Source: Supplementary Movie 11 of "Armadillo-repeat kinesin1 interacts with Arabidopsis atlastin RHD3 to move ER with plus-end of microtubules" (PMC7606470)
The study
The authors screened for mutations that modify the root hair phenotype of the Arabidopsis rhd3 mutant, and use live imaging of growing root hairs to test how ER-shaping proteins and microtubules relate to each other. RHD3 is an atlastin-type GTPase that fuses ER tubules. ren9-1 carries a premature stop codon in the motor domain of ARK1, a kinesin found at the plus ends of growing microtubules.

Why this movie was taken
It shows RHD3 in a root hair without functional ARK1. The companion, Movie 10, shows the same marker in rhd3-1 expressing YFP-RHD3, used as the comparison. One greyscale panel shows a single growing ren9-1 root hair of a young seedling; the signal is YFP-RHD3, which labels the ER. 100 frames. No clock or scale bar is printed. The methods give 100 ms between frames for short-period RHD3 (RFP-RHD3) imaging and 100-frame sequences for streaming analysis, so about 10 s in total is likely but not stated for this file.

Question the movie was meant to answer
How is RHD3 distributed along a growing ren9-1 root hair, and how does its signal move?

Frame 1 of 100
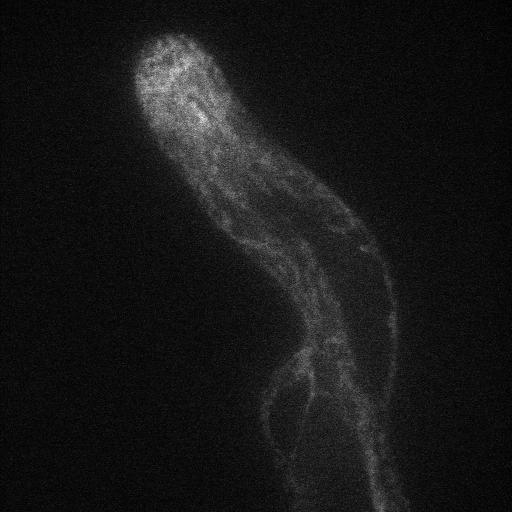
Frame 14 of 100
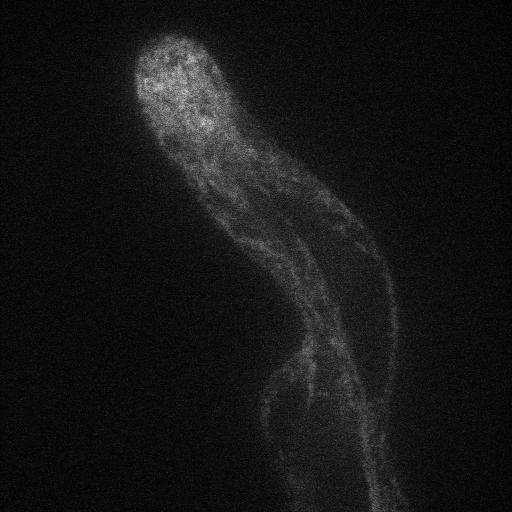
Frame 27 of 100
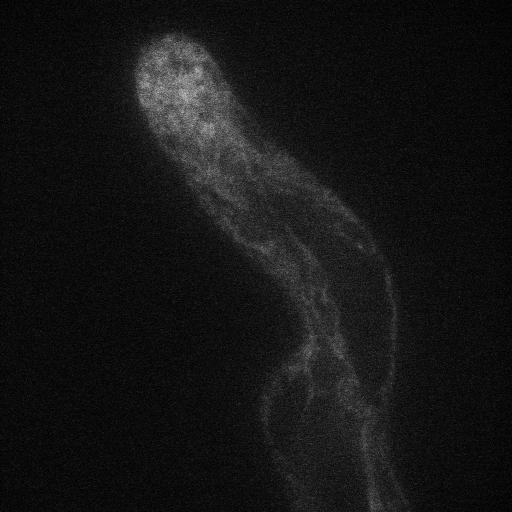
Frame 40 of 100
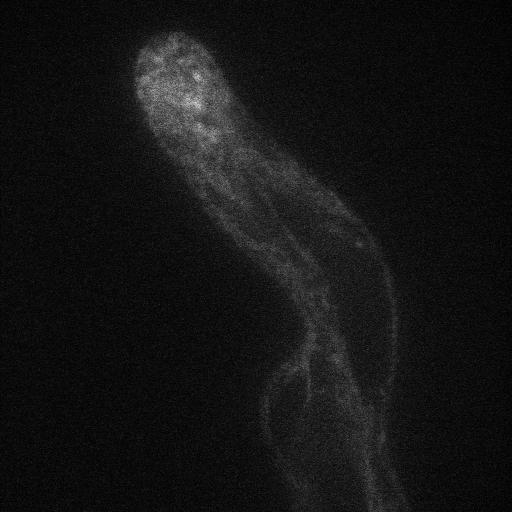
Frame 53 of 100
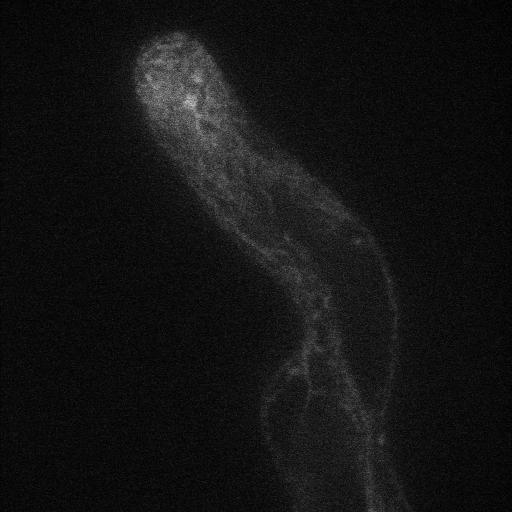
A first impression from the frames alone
The core ER may release dense domains in succession: the final streak closely repeats the first. Seen: at frame 1 a short, bright, lengthwise ER streak sits just behind the dome, with a band lying across the cell nearer the tip. The streak compacts and drifts rearward. A new knot gathers nearer the apex (about frames 34-53), holds, flattens, turns oblique and drifts back. By frames 97-100 it is again a lengthwise streak, at nearly the same distance behind the apex as the frame 1 streak, and a band across the subapex had reappeared around frames 88-92. From about frame 68 the new domain and the older patch keep a roughly constant spacing. Inference: the turnaround zone at the apex may gather ER into a knot, stretch it along the core and release it, about once per 95-100 frames (about 10 s if frames are 100 ms apart). The notes treat the two domains as separate events. Only one recurrence is visible, so chance is a real alternative.

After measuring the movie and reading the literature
ER clumps drift backward; no repeating cycle shown
In one growing root hair, two dense patches of endoplasmic reticulum drift back from the tip one after the other, and the second slows and brightens before moving on, but two patches in one cell cannot show a ten-second cycle and the claimed repeat is only a loose resemblance.

The tests that would decide this cannot be run here. A cycle needs several intervals; this movie holds one. Telling accumulation from focus needs z-stacks; this is one plane. Linking it to ARK1 needs several hairs per genotype; there is one each. What follows is limited to one ren9-1 hair.

In growing root hairs cytoplasm typically moves tipward along the sides, turns in the subapex and returns along the middle. The first reader proposed that the turning zone releases dense ER parcels in regular succession, the last repeating the first.

Two parcels are real (2 of 2). The frame-1 streak and the older patch are one object, followed in both directions in time from 59 to 98 px behind the apex. A second knot lies nearer the tip. It creeps at 0.16 px/frame in frames 31-64 and leaves at 0.71 px/frame afterwards; its contrast rises from 1.22 at frame 11 to 1.55 at frame 59 and then eases. Its origin before frame 12 could not be traced. The brightening is not proof of accumulation: a side knot and the older patch also brighten and fade.

The close repeat is not supported. The final streak is centred 10 px further back, is more than twice as long and has a second streak beside it. With its surroundings it matches the first no better than chance (r=0.44; 37% of unrelated pairs do as well). In fairness, the bright core alone matches better (r=0.82; 8%), as two lengthwise streaks would. The spacing called constant from frame 68 shrinks from about 44 to 29 px, and the band near frames 88-92 does not match the first.

The core moves rearward at 0.28-0.49 px/frame and parts of the flanks move forward, though not everywhere. With a scale read by eye from Fig 7a and an assumed 100 ms interval, that is roughly 0.3-0.5 um/s, between the paper's mean and maximum for ren9-1. The simplest reading is irregular ER patches on reverse-fountain streaming, one of them delayed once.

Movie 10 has no core train, but its core looks vacuole-filled. Movie 5 is too coarsely sampled to test.

The paper gives distribution, bundles and average and maximum speed, not individual domains. The nearest opened work shows mitochondria turning around on circular actin bundles in the same zone. What is left as new is one slow-then-fast episode of one ER patch, cause unknown.

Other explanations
1. Gather-stretch-release cycle of 95-100 frames: about 5%. For: 2 successive domains, a measured slow phase, brightening and elongation; the bright core alone resembles its predecessor (r=0.82, 8% of null). Against: 1 interval only; surroundings match at chance; position, length and band differ; gate signals share no period.
2. One-off local pile-up where flow slows, no periodicity: about 35%, compatible with the best explanation. For: slow phase with excess rising 2.6-fold, then faster phase in which wider-disc excess is kept. Against: brightening is not special to the stalled knot: the lateral knot rises and falls 40-147-42 and the older patch 146-185-107, 3 of 3 tracked features.
3. Focal-plane entry, exit or rotation of a 3D strand: about 40% as the cause of the brightening. For: single plane; all 3 tracked features rise and fall. Against: the older patch stays trackable for 100 frames.
4. Feature specific to loss of ARK1: cannot tell, about 15%. For: the paper reports RHD3 bundles in ren9-1; none like this in Movie 10. Against: one hair each, different vacuole geometry; bundles are also occasionally seen without taxol.
5. Bleaching, drift or splice artefact: under 3%.
2-4 overlap.

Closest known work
Nearest: PMC3953408 (opened in passages): in Arabidopsis root hairs mitochondria turn around on circular F-actin bundles in the subapex; same cell, zone and bidirectional flow; differs in organelle and genotype, with no clump, stall or cycle in the passages read. PMC7606470 (opened, source): same experiment; ER streaming speed and bundles, no individual domains. PMC3792037 (opened in passages): myosin XIK in root hair tips, background only. PMC3871054 (opened in passages): ark1 hairs have bundled microtubules and F-actin reaching the apex; no ER movement in passages read. Left as new: one measured slow-then-fast episode of one ER patch in one ren9-1 hair.

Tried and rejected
Frame-1 template against the end of the movie at three window sizes: chance level with surroundings, better than most null pairs for the bright core alone. Gate series at five distances: no shared period. Band template: no return. Bulk pulse: middle zone flat at 2.49-2.62 while the dome zone falls 2.83 to 2.37. Movie 10 long-lag matches (median 0.62): its apical ER is more static, so not used as threshold. Movie 5 kymograph: undersampled. Brightening as proof of pile-up: rejected, since all 3 tracked features rise and fall.

